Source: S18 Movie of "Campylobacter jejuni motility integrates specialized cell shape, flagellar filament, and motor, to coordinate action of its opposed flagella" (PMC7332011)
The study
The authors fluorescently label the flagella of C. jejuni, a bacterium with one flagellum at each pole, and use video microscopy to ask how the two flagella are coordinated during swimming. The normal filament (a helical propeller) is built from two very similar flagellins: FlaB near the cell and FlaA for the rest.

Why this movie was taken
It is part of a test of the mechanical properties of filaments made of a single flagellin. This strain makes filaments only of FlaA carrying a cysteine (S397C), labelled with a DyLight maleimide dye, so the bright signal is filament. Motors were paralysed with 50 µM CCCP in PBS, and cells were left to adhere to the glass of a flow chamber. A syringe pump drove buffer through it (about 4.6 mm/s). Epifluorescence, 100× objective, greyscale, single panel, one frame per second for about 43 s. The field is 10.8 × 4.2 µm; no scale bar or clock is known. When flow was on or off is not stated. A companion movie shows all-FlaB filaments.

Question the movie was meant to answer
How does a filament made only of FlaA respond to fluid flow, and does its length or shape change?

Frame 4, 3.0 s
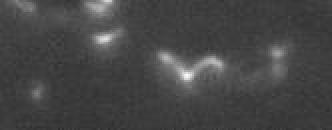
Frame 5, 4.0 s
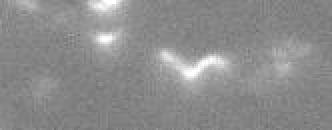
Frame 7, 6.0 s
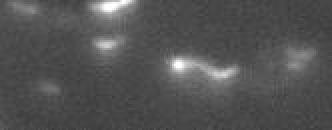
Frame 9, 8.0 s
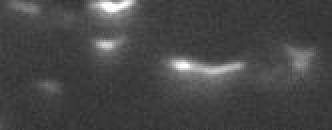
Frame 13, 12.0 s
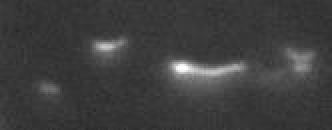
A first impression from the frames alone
The filament passes through a similar series of shapes at a similar pace in both flow directions. After the first pull the filament shows a deep V (3-4 s), then an S with crest and trough (6-7 s), then a shallow, nearly straight dip (8 s onward). After the reversal it shows a deep V (15-16 s), an S (18-19 s), then a shallow form (20 s). In both cases V to S takes about 3 s and S to shallow about 1-2 s, although the crest and trough order differs between the two S forms. A micrometre-long filament in water should reach elastic balance in far less than a second, so a series lasting seconds implies a slowly rising load (pump or tubing compliance), slow torsional release at the held end or hook, or slow slip at the glass. The notes treat the bend shifts as separate rolling steps and do not report the repeat. Two cycles in one filament could be coincidence.

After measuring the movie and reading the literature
Flagellum straightens over seconds as flow pulls it
One bacterial propeller filament stuck to glass straightened in a similar order over several seconds in both of two flow directions while holding a whole cell; a slowly building flow is the likeliest reason, but flow speed was never recorded.

What is missing comes first: flow speed was not recorded, and there is one FlaA filament with two loadings. The shape order is seen; its cause is inferred.

In both loadings (2 of 2) this filament passes from V to S to shallow. First: V f4-5, S f7-8, shallow f9-13. Second: V f16-18, S f19-20, nearly flat f21. Path/chord ratio falls to 1.01 both times. "Similar pace" is weak: sampling is 1 s, f6 contains two shapes, and the second run never settles because the cell is lost by f22.

The filament is not a bare one. A dim outline and second bright object beyond its free end swap sides at reversal and vanish with it. S19 shows cell bodies swinging about stuck filaments, and Fig 5B draws the same arrangement. Thus it acts as a spring pulled by a cell. I would still expect elastic balance well within a second (inference, not calculated).

Slow build-up of drag is the likeliest cause, about 60%. Multi-second lengthening occurs in 3 of 4 loadings across both flow movies. A separate stuck spot in S18 takes about 3 s to shift each time. In S19 two all-FlaB cells lengthen together with rise times of 2.0 and 2.6 s and later shorten together before a flip; a fixed particle excludes stage drift. Once, before the S18 reversal, the shapes run backward: f15 matches f7 at r 0.954, f9-13 at 0.82-0.84. Slow syringe-pump response is known elsewhere.

Several results oppose it. The second S19 reversal is nearly immediate. Shortening before reversal is absent at the first S19 reversal, and S18 neighbours share it only weakly. After the S18 reversal the neighbours settle by f17-18, yet the filament changes from V through S to flat in f18-21 and the far end moves 0.27 µm more. Either short neighbours saturate, or the attachment or filament was yielding before it failed. Rolling may add to the shape changes; a single projection cannot exclude it. The V-S-shallow series is absent from 2 of 2 FlaB cells, too few to assign it to FlaA.

The paper reports stretch and shows both end shapes; I found no time course. What remains new is small: the intermediate S, its repeat, and one reverse run. If Fig 5B's "-Flow" picture is from f4-5, which I matched only by eye, an unrelated spot had already moved 30-70% of its way, so it may not be a zero-flow shape.

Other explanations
1. Slip, peeling or yielding at the held end or filament in the second direction, ending in loss: 20% as main cause, about 50% as a contributor (1 event). For: movement after neighbours settle in f18-21; last step 0.145 µm, then loss. Against: held-side edge fixed at x 177-178 in f17-21; plateau in f9-13; S returns on unloading.
2. Torsional release or axial roll of filament and cell: 12% as main cause, 40% as contributor. For: trough jumps from x 187-189 to 220-222, then about 212; two shapes in f6. Against: lateral size also falls. Test needed, 3D or faster imaging: cannot be run.
3. Polymorphic switching under load: 5%. For: f6 double image. Against: handedness and pitch are not resolvable; second direction looks gradual.
4. Coincidence, focus or display artefact: 3%. n is only 2 loadings of one filament, but different objects show multi-second timing.

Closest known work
Nearest: PMC7332011 (source; passages and Fig 5 opened). Same: filament type, V and shallow end shapes, cell hanging from a stuck filament. Left as new: only the intermediate S, its order in both directions and its single reverse run on unloading.
PMC12802323 (passages opened): Pseudomonas flagella bent by flow, reversibly on reversal; no ordered straightening in the passages read.
PMC6299084 (passages opened): Shewanella FlaA/FlaB elastic-rod model with polymorphism; no flow stretching in those passages.
PMC10673418 (passages opened): syringe-pump systems take seconds to hours to reach steady flow; no bacteria.
PMC7281095 (abstract only): air compliance delays syringe-pump flow.
Searches for flow-induced flagellar transformation and force-extension found no closer open paper.

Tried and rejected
Path length as true stretch: unreliable because of blur and the bunched held end. Faint arc in f16 as a relaxed V: r 0.81-0.88 with f4-6 but 0.83 with f15, best shifts at or near the search limit. Two-state mixing in f19-20: gradual change fits as well. Filament extents in S19 by threshold: unstable, replaced by body centroids. Rise-time fits after the second S19 reversal: U 1.6±1.1 s with amplitude only 3 px, L did not fit. Pre-reversal fall in neighbours as a shared load signal: at best weak.

